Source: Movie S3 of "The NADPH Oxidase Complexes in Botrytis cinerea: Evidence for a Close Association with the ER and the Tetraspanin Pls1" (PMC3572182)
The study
The authors delete genes for NADPH oxidase subunits and for BcPls1, a small four-pass membrane protein (tetraspanin), test the mutants' development and infection of plants, and use GFP fusions to see where the proteins are in the cells.

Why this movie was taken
It is part of the localization work on BcPls1. Conidia (asexual spores) of a bcpls1 deletion strain carrying a GFP-BcPls1 fusion germinate in Gamborg B5 medium with 2% glucose. The fusion is driven by the native bcpls1 promoter, so green signal depends on when and where the gene is expressed as well as on where the protein goes. Single panel: epifluorescence GFP (green) over a grey transmitted-light image. The printed clock (h:min:s) runs from 0 to about 14.5 h; 59 frames, so about 15 min apart if evenly spaced. No scale bar is seen in the first and last frames; the scale is not stated.

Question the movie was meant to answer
As conidia germinate and grow, does GFP-BcPls1 signal appear, and if so when, in which germlings and in which part of them?

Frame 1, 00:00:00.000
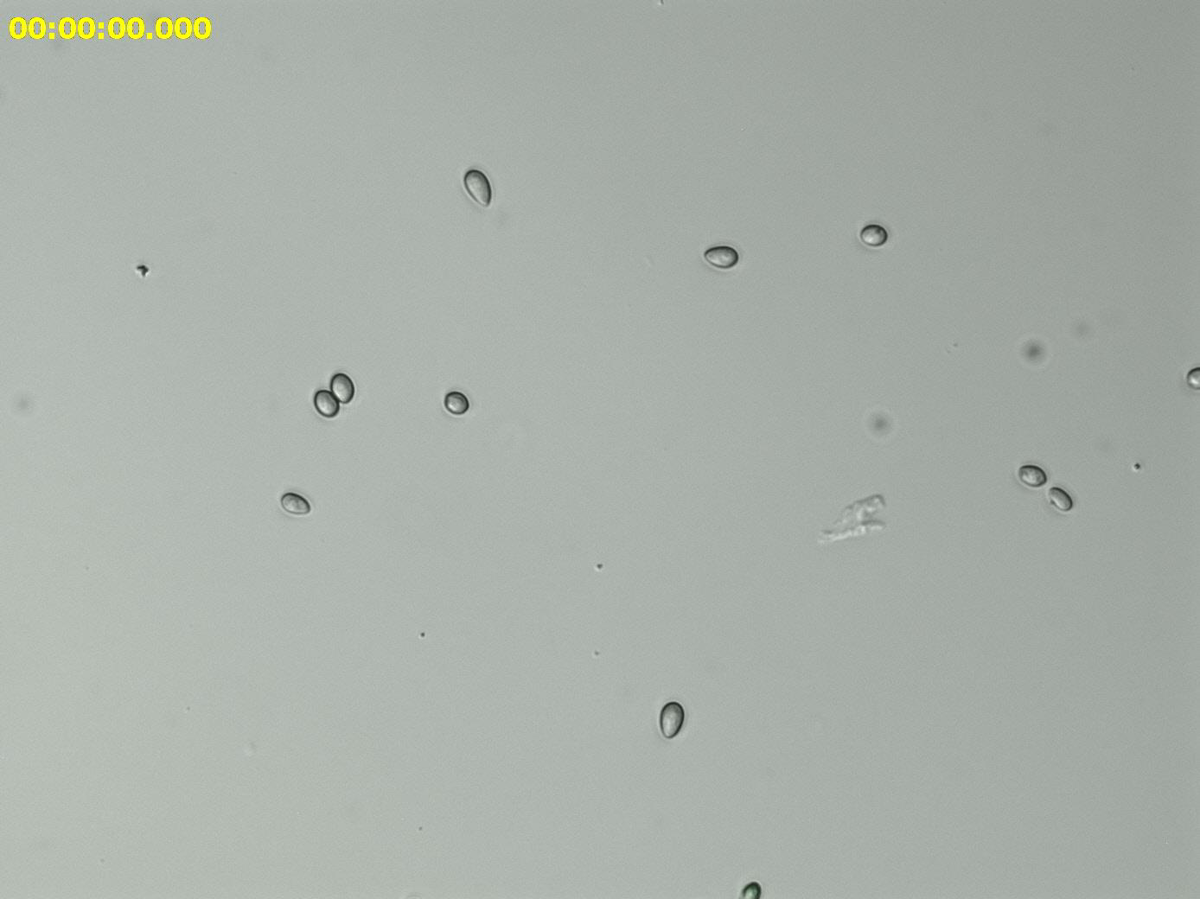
The conidia of *Botrytis cinerea* are dispersal cells: each holds nuclei, stored reserves and a largely idle growth machinery inside a stiff wall. Sugar such as the glucose supplied here normally wakes them. The spore takes up water, swells, picks a site of polarity and directs secretory vesicles there, so that a germ tube breaks through and extends at its tip. BcPls1 is a tetraspanin, a membrane protein that probably organises partner proteins. In other work, fungal Pls1 is needed for appressoria to penetrate the host, and it is thought to act with the NoxB NADPH oxidase. Here GFP-BcPls1 is the only BcPls1 present and its own promoter drives it, so signal will require both gene expression and accumulation of the protein in a membrane compartment.

At time zero the spores are still ungerminated. About a dozen smooth ovals, some tapering toward what is probably the old attachment point to the conidiophore, lie singly or in touching pairs, and none has a germ tube. Nearly all lack detectable GFP, so the fusion is absent or below detection. One conidium at the field's edge gives a weak signal; this could be early or leftover fusion protein, or autofluorescence of a damaged spore. Whether it germinates will help decide.

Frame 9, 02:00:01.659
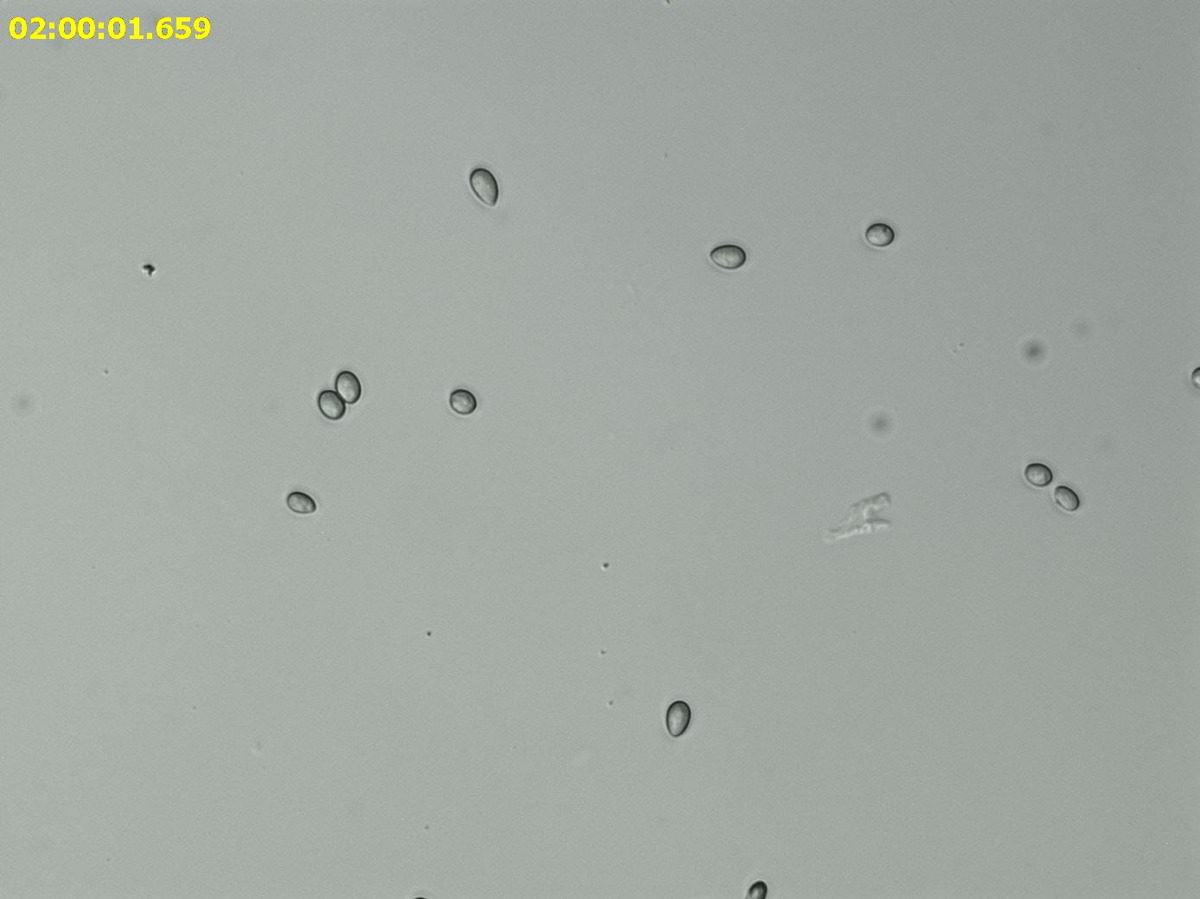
The conidia are still in the pre-germination phase, when a waking spore takes up water, restarts protein synthesis and loosens its wall before committing to a growth site. After two hours none has a germ tube or a visible bulge. Several spores, including the touching pair and the solitary rounder one beside it, look slightly plumper in both length and width. That fits early, roughly isotropic swelling, although the gain is small enough that a focus change could contribute. In other filamentous fungi, wall material is added around the whole spore at this stage, before the polarity machinery concentrates secretion at one point.

No spore shows detectable GFP-BcPls1, so swelling does not visibly require its accumulation; low expression could still be missed. The edge conidium's weak signal disappeared early and did not return. This argues against rising expression there and leaves bleached leftover fusion protein or fading autofluorescence as possibilities.

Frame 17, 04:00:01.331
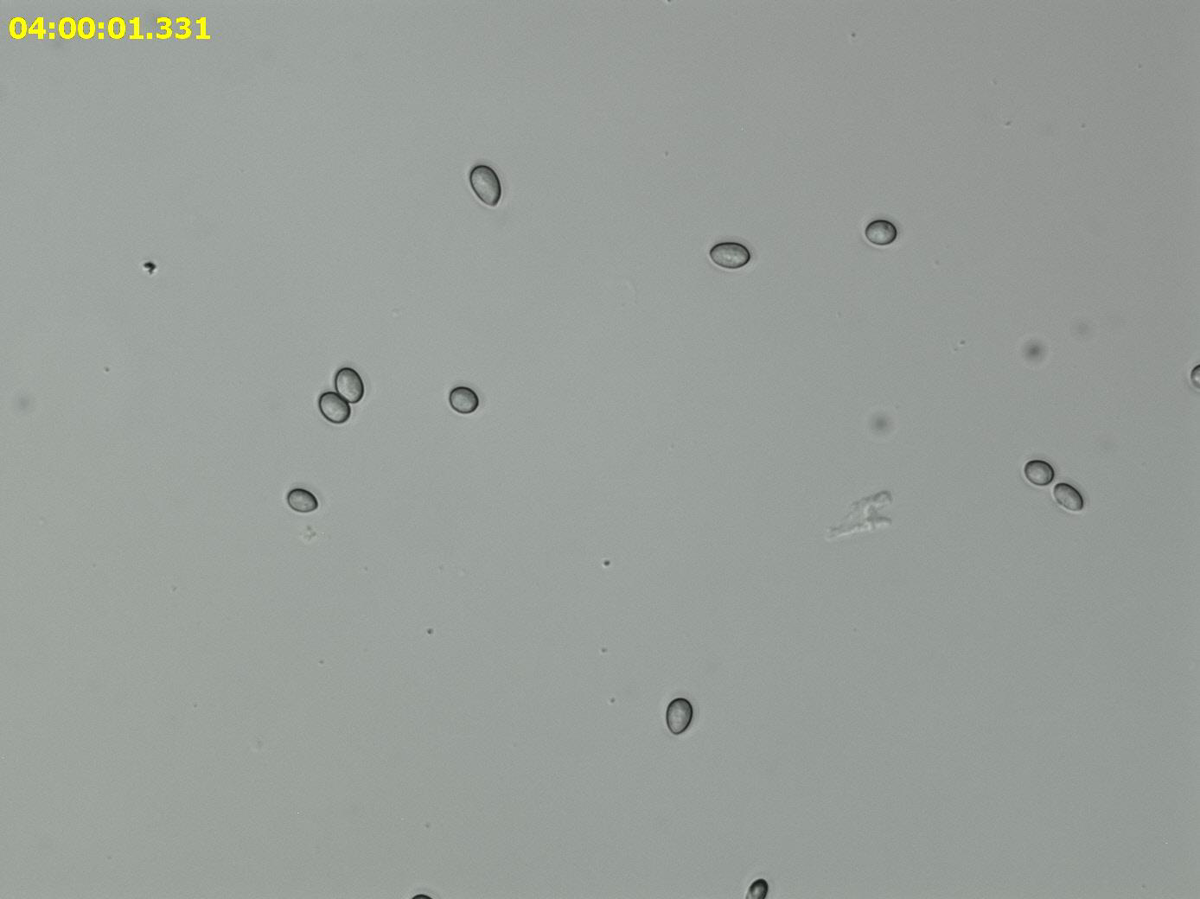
The conidia keep swelling without yet choosing a visible growth site. Most spores enlarge gradually over these two hours, by roughly a tenth in length or width, with no sudden jump. The lower spore of the touching pair and one of the more distant pair gain most. The solitary tapered spore below the touching pair changes little, and the isolated lower spore least of all. This uneven gain, built up steadily among spores in the same field, makes a focus change less likely and strengthens the earlier reading of real growth. The spores are probably mobilising reserves and taking up water, with turgor stretching a wall that is being loosened and refilled. The unequal response suggests they leave dormancy at different times.

No conidium has a germ tube or clear bulge; the slight lengthening of some spores could precede polarised growth but does not demonstrate it. GFP-BcPls1 remains undetectable even in the most swollen spores, so any accumulation above the detection limit must come later than this swelling.

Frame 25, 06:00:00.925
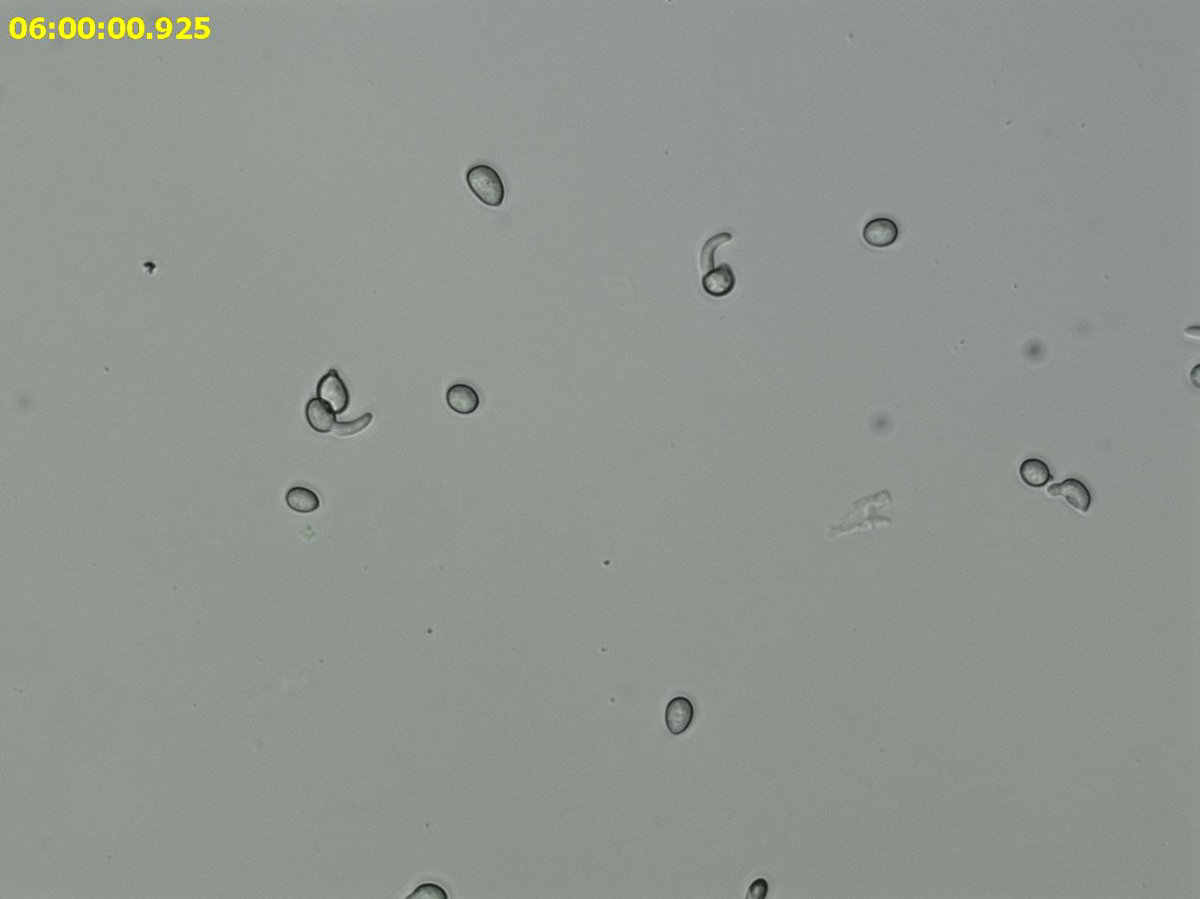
The conidia now begin to break symmetry: some focus growth at one wall site and push out a germ tube, probably where the polarity machinery directs secretory vesicles and turgor stretches newly softened wall. By 04:45 the elongated conidium in the upper centre and the lower spore of the touching pair each have a small bulge. One of the distant pair follows by about 05:00, and its outgrowth is still a short stub at six hours. The first two now carry curved tubes about as long as a spore. Their bodies have also turned, so apparent length is a poor measure of tip speed. The touching pair's upper spore has a pointed end, probably an emerging tube.

Several solitary conidia remain unpolarised, including the tapered spore that swelled little, while the strongly swollen lower spore of the touching pair was among the first to germinate. This supports staggered exit from dormancy. GFP-BcPls1 remains undetectable even in the young tubes, so germ-tube emergence does not visibly require its accumulation.

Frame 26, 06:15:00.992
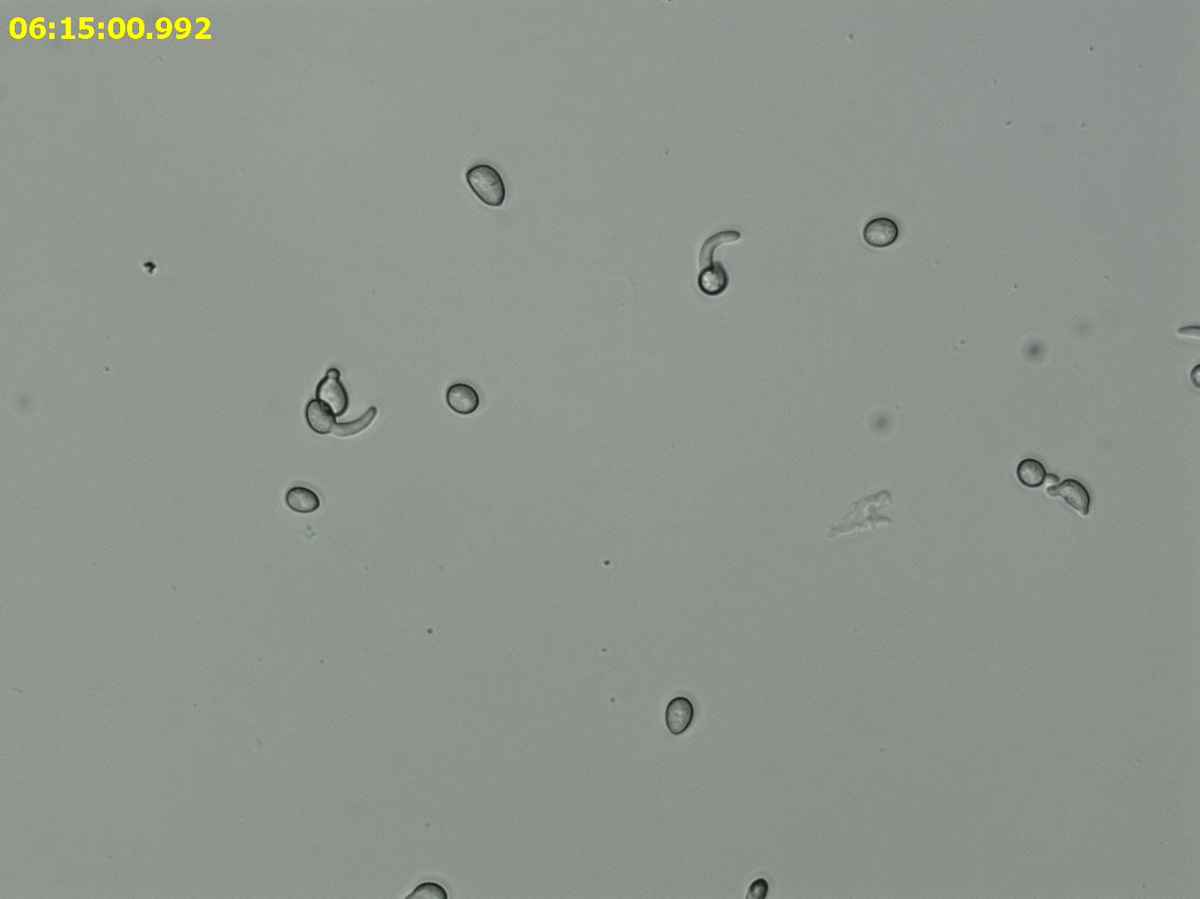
More conidia are committing to polarised growth, while the germlings already polarised extend their tubes. The pointed end of the touching pair's upper spore has rounded into a small knob on a narrow neck, confirming the suspected germ tube. In the distant pair, the rounder spore now has a clear stub facing its neighbour's outgrowth. The two could be attracting each other, as germlings of other fungi do before fusing, but one facing pair may be chance and no contact is evident.

The two oldest tubes gain roughly a fifth of a spore length in 15 minutes and keep their width, as expected if new wall is added mainly at the tip. The upper central spore's body shifts slightly as its tube lengthens, so it is probably only loosely attached. The remaining solitary spores stay unpolarised, continuing the staggered germination.

GFP-BcPls1 is still undetectable in spores and tubes, so this early elongation also proceeds without visible accumulation.

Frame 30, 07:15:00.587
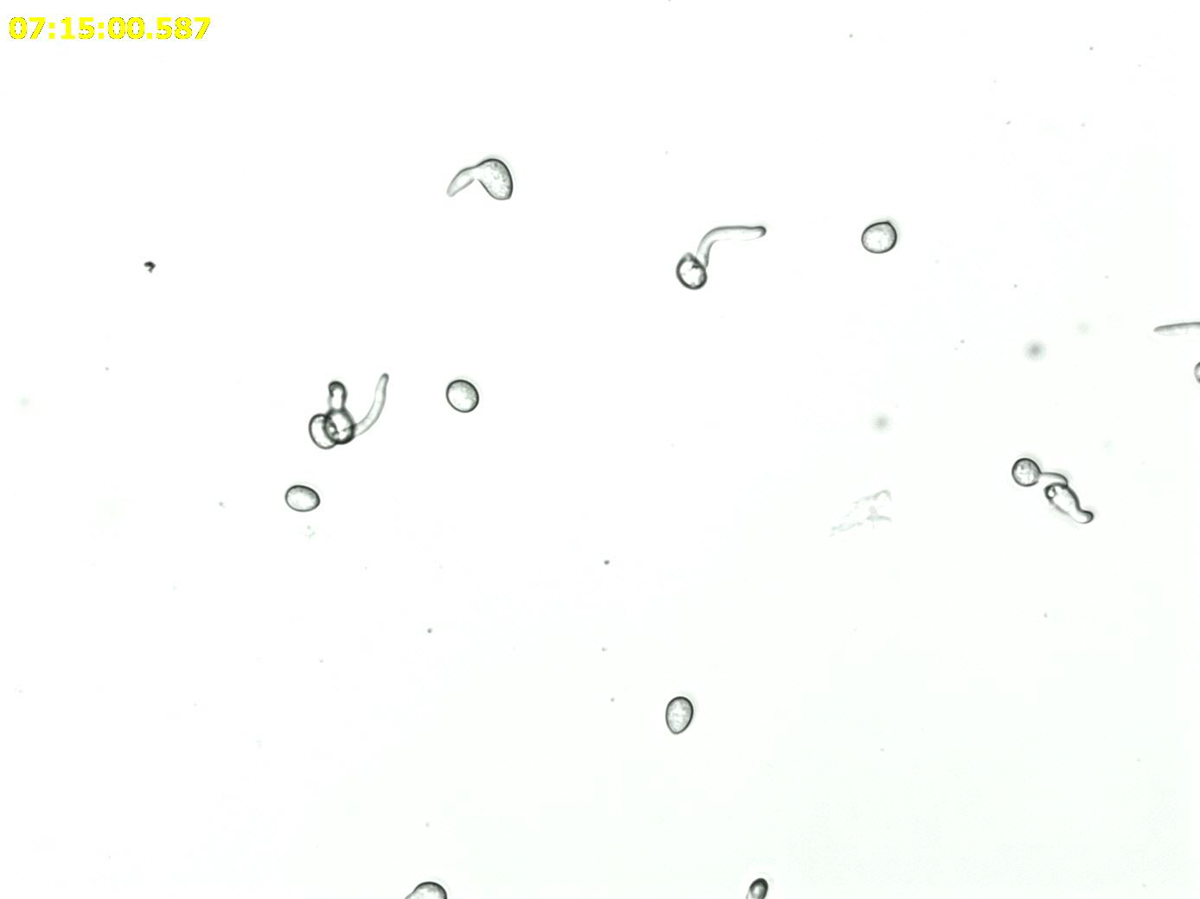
Staggered germination continues, and a newly committed spore polarises quickly. The large solitary conidium near the upper central germling had no tube an hour ago and now carries one nearly a spore length long, arising from its slightly angular shoulder. That speed suggests reserves and secretory machinery were largely ready before the growth site was chosen. The two oldest tubes lengthen by roughly half a spore length or more at near-constant width, as expected from sustained tip secretion, and the touching pair's knob becomes a short, blunt tube. Several solitary spores remain unpolarised.

In the distant pair, the rounder spore's tube passes beside its neighbour's facing outgrowth and ends over or against the neighbour's body. The two tips do not meet, which weakens the case for tip-to-tip attraction; contact cannot be told from overlap. The neighbour meanwhile grows a second outgrowth from its far end, so one growth axis has not suppressed all others.

GFP-BcPls1 cannot be judged here because the transmitted light is nearly saturated.

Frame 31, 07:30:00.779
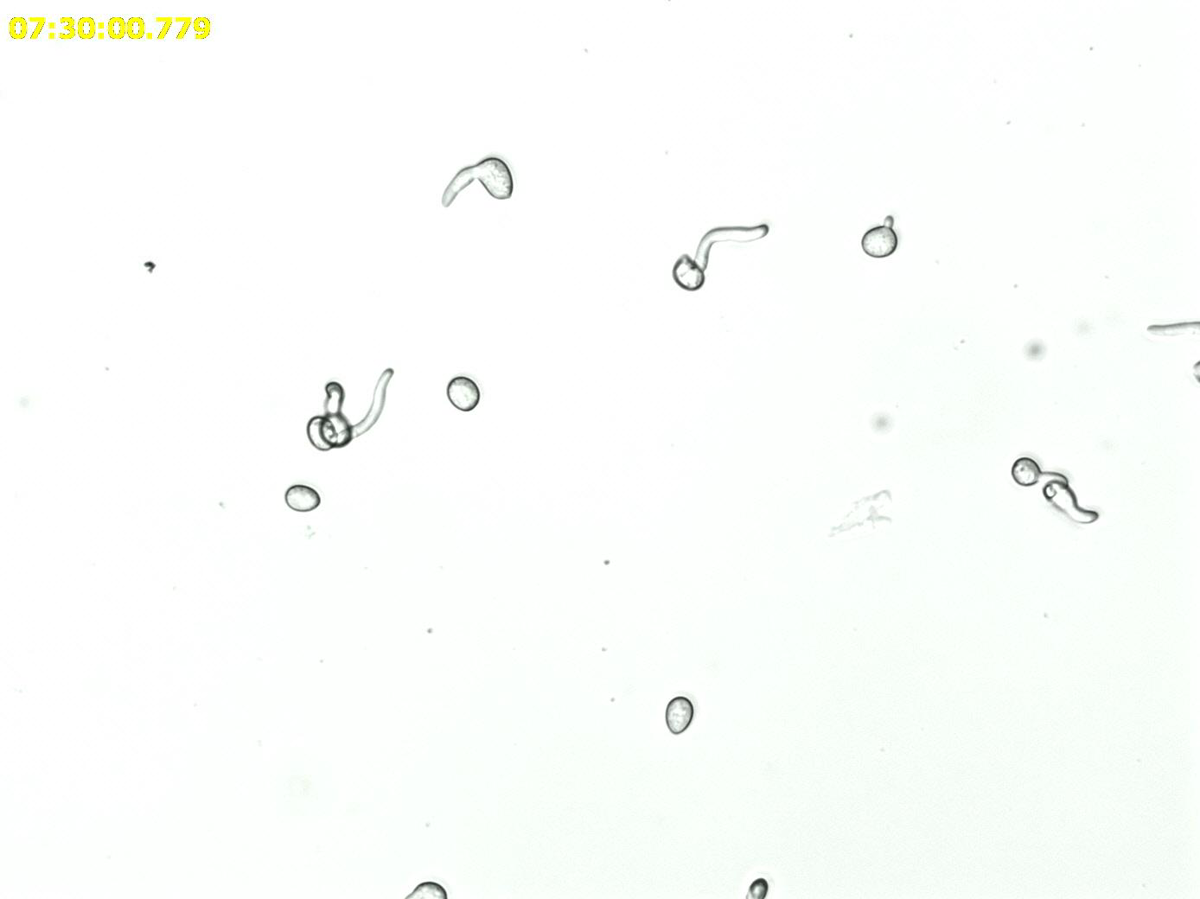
Another late starter leaves dormancy: the solitary conidium to the right of the upper central germling, still without a tube 15 minutes ago, now has a narrow stub about a quarter of a spore long. A stub appearing this quickly probably means that secretion was already concentrated at that site, so the last step was local wall yielding under turgor.

The large conidium's young tube gains roughly a third of a spore length. The two oldest tubes lengthen less, by about a fifth or under, so the germlings are not extending in step. The touching pair's short tube gains little visible length while its apex darkens and turns end-on, so it is probably growing out of the focal plane. In the distant pair, the neighbour's far outgrowth lengthens slightly while the facing tube still overlaps or touches its body, with no clear sign of fusion. Three solitary spores remain unpolarised.

No GFP-BcPls1 is discernible, but the bright transmitted light could hide a signal.

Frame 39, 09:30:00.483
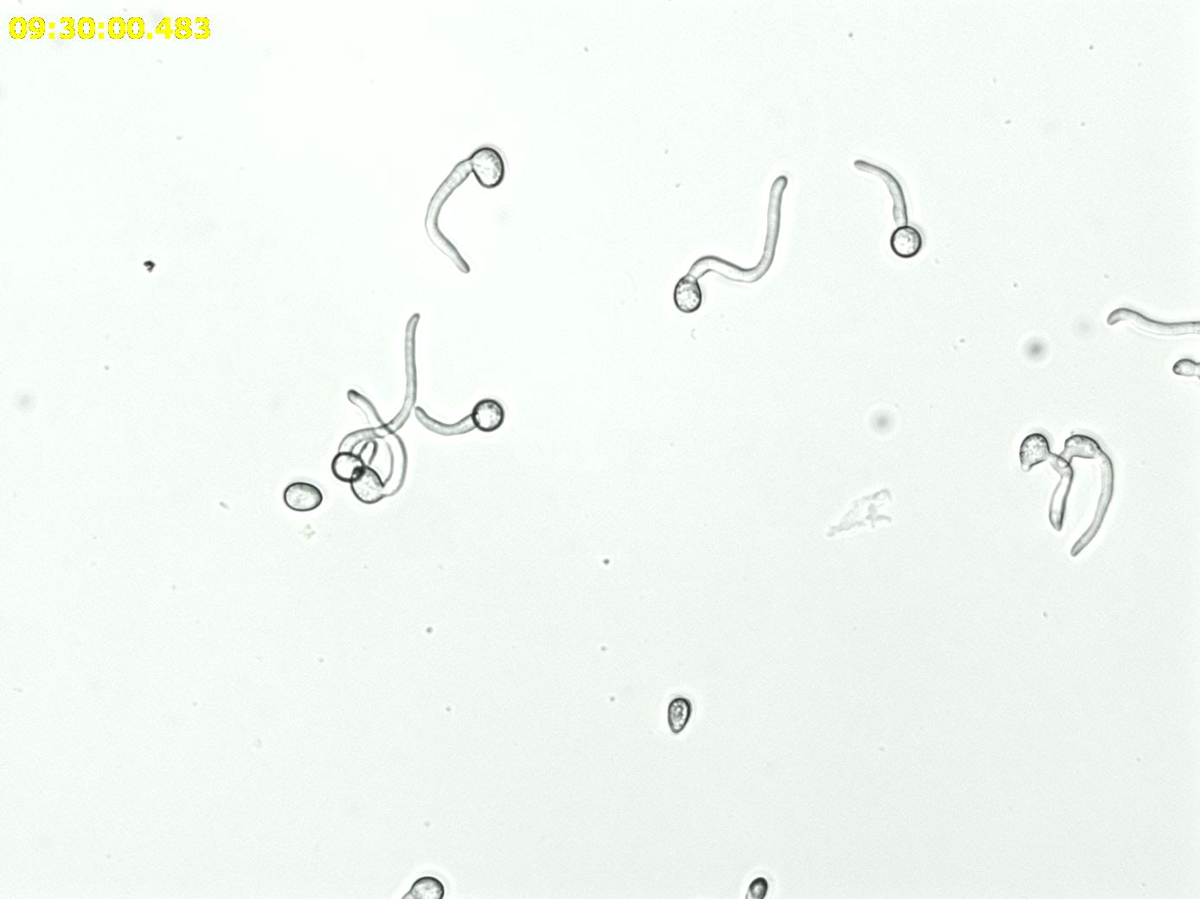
Once a conidium has polarised, tip growth runs on steadily here, whatever its start time. The conidium nearest the touching pair puts out a stub by 07:45 and carries a tube about two spore lengths long by 09:30. The late starter beside the upper central germling gains about as much, while that older germling nearly doubles its tube. The delay therefore seems to lie in committing to a growth site rather than in growth capacity.

The isolated lower spore, which barely swelled, fails instead. Within one 15-minute step, by 08:15, it shrinks, turns coarsely granular and does not recover, which points to sudden loss of turgor and probably death.

The touching pair's short tube comes to lie flatter as the spores roll. In the distant pair, the rounder spore starts a second stub by 08:00 that stays arrested, while its first tube continues past the neighbour's outgrowth; a tip-to-tip fusion that ends growth is therefore unlikely. The tapered spore remains unpolarised. Even multi-spore-length tubes show no distinct GFP-BcPls1, although the bright transmitted light could mask it.

